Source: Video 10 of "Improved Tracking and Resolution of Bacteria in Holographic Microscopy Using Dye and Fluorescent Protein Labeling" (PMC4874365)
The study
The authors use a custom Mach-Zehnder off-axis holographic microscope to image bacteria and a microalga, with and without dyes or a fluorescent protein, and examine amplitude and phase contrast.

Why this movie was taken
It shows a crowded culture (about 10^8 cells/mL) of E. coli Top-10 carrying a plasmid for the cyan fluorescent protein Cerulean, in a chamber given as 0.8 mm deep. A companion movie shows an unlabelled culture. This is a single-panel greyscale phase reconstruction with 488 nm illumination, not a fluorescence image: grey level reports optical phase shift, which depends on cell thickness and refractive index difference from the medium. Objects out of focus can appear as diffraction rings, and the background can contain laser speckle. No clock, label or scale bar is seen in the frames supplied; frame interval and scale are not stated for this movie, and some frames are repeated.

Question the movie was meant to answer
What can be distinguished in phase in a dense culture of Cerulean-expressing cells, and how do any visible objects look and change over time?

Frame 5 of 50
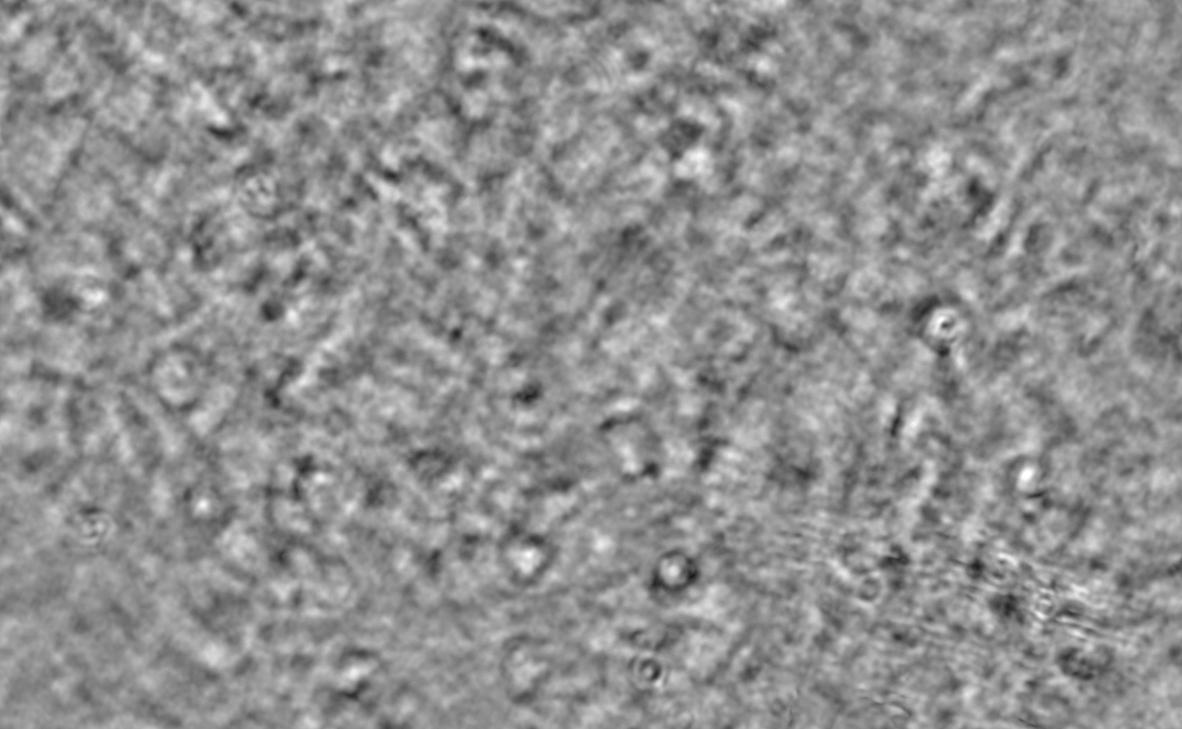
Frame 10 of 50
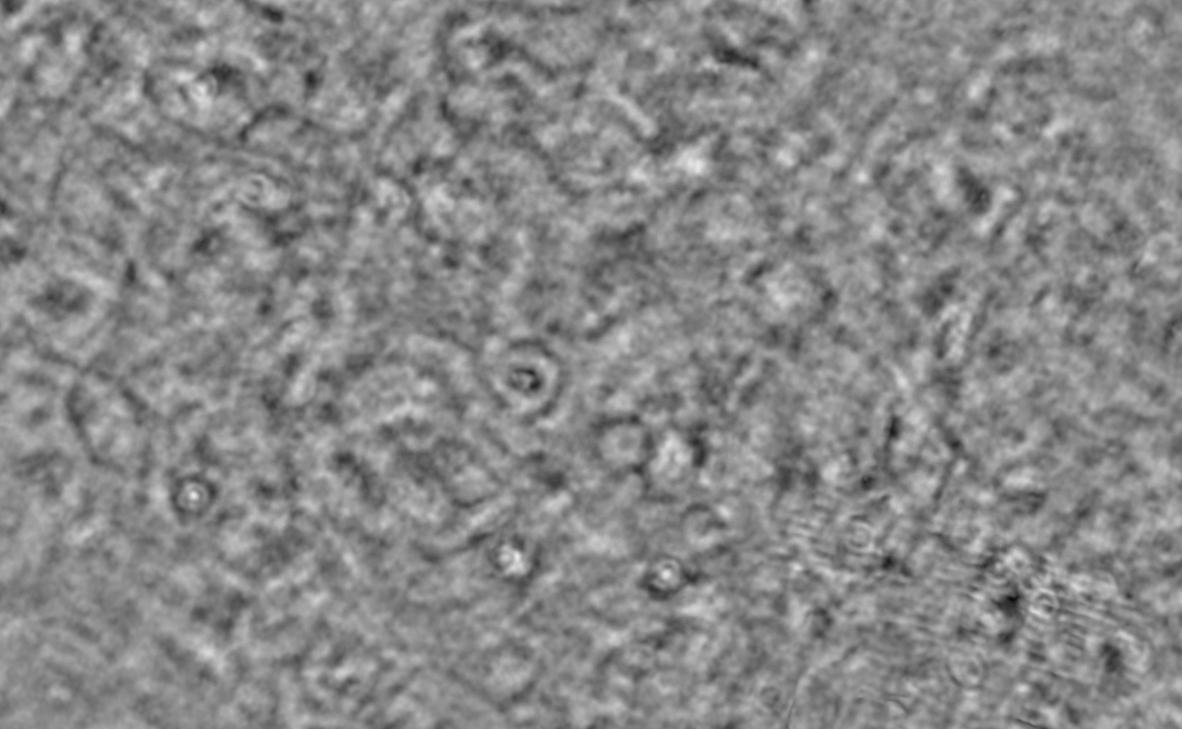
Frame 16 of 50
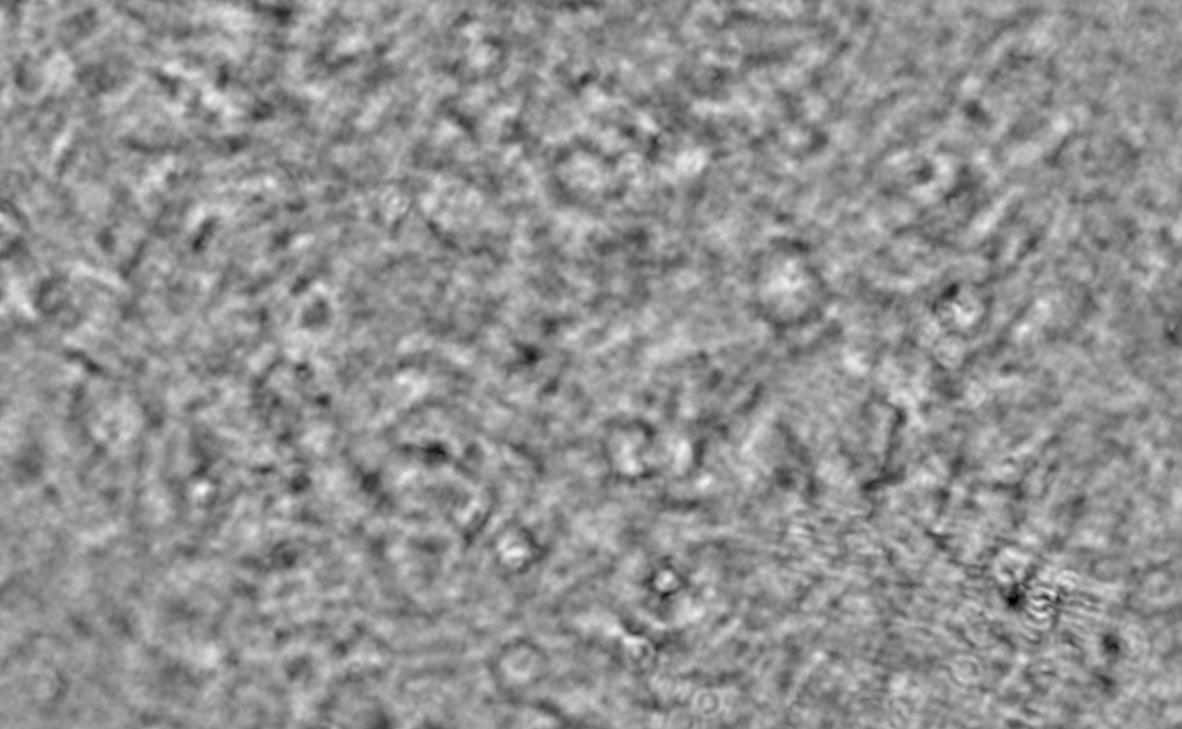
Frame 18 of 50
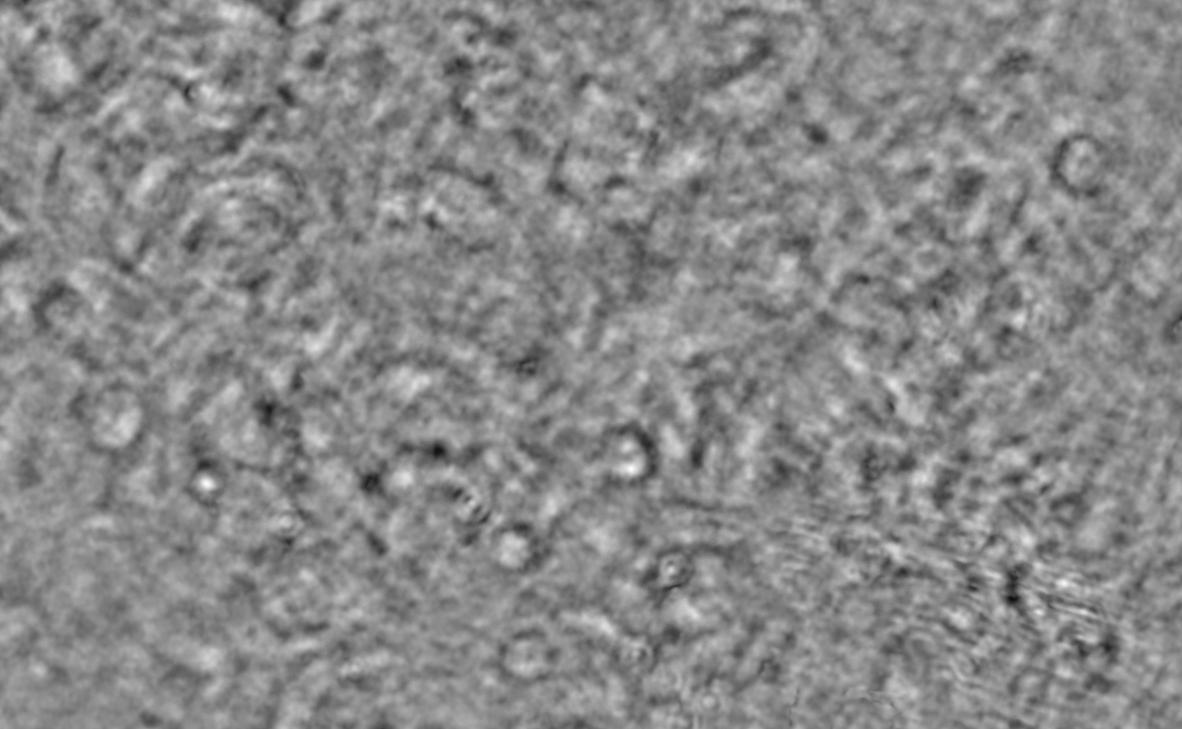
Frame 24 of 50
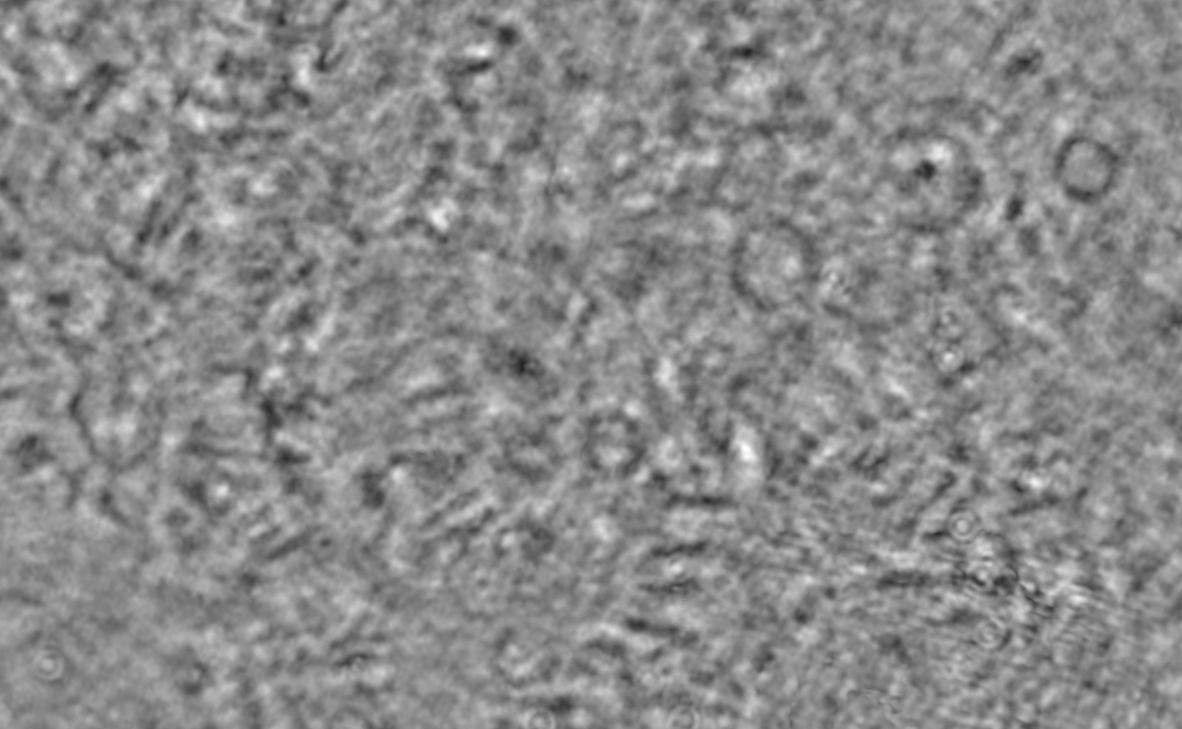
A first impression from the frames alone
Fine-ringed bodies vanish and return at the same sites with little change in ring size. Seen: the right-hand site shows a tightly ringed or dark-centred body at frames 3-9, 14-17, 20-22, 28-33, 44 and 49, always within about one body width. A left-of-centre site shows one around 7-16 and again as a crisp ring at 49, with a bright patch there from about 39. A site low in the field shows one at 1-9 and again at 16-18, although the notes had it lost at 10. Inference: a freely diffusing cell should wander sideways as well as in depth, so repeated return to one place suggests bodies stuck to a window, or fixed specks, that are intermittently hidden by coherent light scattered from the crowd. Visibility would then report interference from other cells as much as depth, which weakens the notes' main reading that fading means leaving focus. Different cells occupying one spot by chance remains possible.

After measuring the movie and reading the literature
Ringed cells flicker near same spots; cause untested
In a crowded hologram movie of E. coli, ringed bodies come and go repeatedly at one of three named spots, but no more often than at other spots where a ringed body was detected, and their pattern, number and position change, so fixed specks or stuck cells are not shown.

The test that would settle this, refocusing the raw holograms through the chamber, cannot be run: neither holograms nor a cell-free recording is supplied. What follows is what the phase movie alone can show.

The first reader saw ringed bodies vanish and return at three sites with little change in ring size, and suggested stuck cells or specks hidden at times by light from the crowd. Of 50 frames, 36 are unique. Repeated bouts are clear at 1 of 3 sites, the right-hand one. The low body drifts and stays faintly visible through most of its gap. The left rings fail their own template threshold, although a ring detector finds six bouts there, more than at 91% of comparable spots.

At the right site the pattern changes and two bodies are present in frames 14-24. Centres range over 22 px with rms 8.0 px, inside the 3.6-12.3 px of four tracked cells. It has detections in 10 of 36 frames, in 4 bouts, ordinary among 361 spots where a ring was seen; the low site is ordinary too. So staying in place, by itself, does not mark a stuck body here.

Several measurements go against a purely ordinary reading. Returns after a gap are commoner than local chance, about 9-10% against 6%. Cells move less than free diffusion would predict if the assumed scale and time base hold. A constant-body injection test seemed to exclude simple hiding, but a visibly still body in Video 9 fails it as well, so it decides nothing.

That Video 9 body, near (368,530), is the best case for the reader's idea. It keeps place and outline while its core reverses 14 times in 36 unique frames, against a random median of 8 and 95th percentile of 14. It is one body in one movie, and Video 9 as a whole shows no gapped excess. In Video 10 a strong cell in the same kind of crowd keeps a bright core in 15 of 15 frames.

My reading is slowly wandering cells near focus, with depth change, crowd interference and neighbours contributing, at about 55%. Stuck cells behind a fluctuating crowd stay possible at about 20%. The source already states the crowding limit and the bright/dark switch with focus, and shows ring change with depth in Figs 4 and 7. Later work describes crowd noise. Only the site-by-site description is new, and it is minor.

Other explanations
1. Stuck cells hidden now and then by coherent crowd light (the reader's reading): about 20% for the Video 10 sites. For: points a-d above; Video 9's body, 1 of 1 such body examined, keeps place and outline while its core reverses 14 times over 36 unique frames (random median 8, 95th percentile 14), spread 1.23 against a random 99th percentile of 1.20. Against: at the right site core reversals (11) and spread (0.66) are not above random (95th percentile 14; median 1.16); bodies move up to 22 px. The persistent-texture test was negative at all sites but also missed the Video 9 body, so it does not count.
2. Different cells by chance: about 20% as main cause; two bodies coexist at the right site, and 2 of 3 sites are ordinary. Against: the field-wide excess.
3. Fixed optical specks: about 3%; bodies move while the field does not.
4. Reconstruction or playback artefact: about 2%; repeats are exact duplicates and cannot make gaps.

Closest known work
Nearest: PMC4874365 (source, opened): same movies; crowding limits visibility at about 10^8/mL, centre switches bright/dark through focus. Differs: no time course at fixed sites.
PMC5610429 (opened, passages): DHM of bacteria; signal-to-noise drops abruptly with concentration through multiple scattering; still particles removed by median subtraction. Differs: no flicker of a still body in a crowd.
PMC12525663 (opened, passages): phase noise rises with chamber height and density. Static model.
PMC8401815 (opened, passages): Brownian motion of single cells in DHM, used as yardstick.
PMC12371884: search opening only.
Left as new: only the description of one flickering, apparently fixed body in Video 9 and a small excess of gapped returns in Video 10.

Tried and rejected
Fine-energy threshold: mostly background, and merged the two right-hand bodies. Whole-field shift control: ignored uneven density, replaced by local shifts. Low-rank persistence: failed its positive case. Injection test: first read as evidence against hidden constant bodies; withdrawn as decisive because the still Video 9 body gives the same result. Video 9 profile centres hit the search limit (y=532) in many frames, so the core test was repeated at one fixed point. Fixed-point core test is weak for moving bodies: the upper-right ring gives 8 sign changes in 23 frames though always visible. Video 4 as a no-flicker control: withdrawn as clean, since of three slow objects the edge one stays between -4.6 and -6.9, one fades from -3.9 to -1.0, and one was crossed by a swimmer; 14 of its 19 frames are unique. One combined script returned nothing and was rerun as 37 and 38.

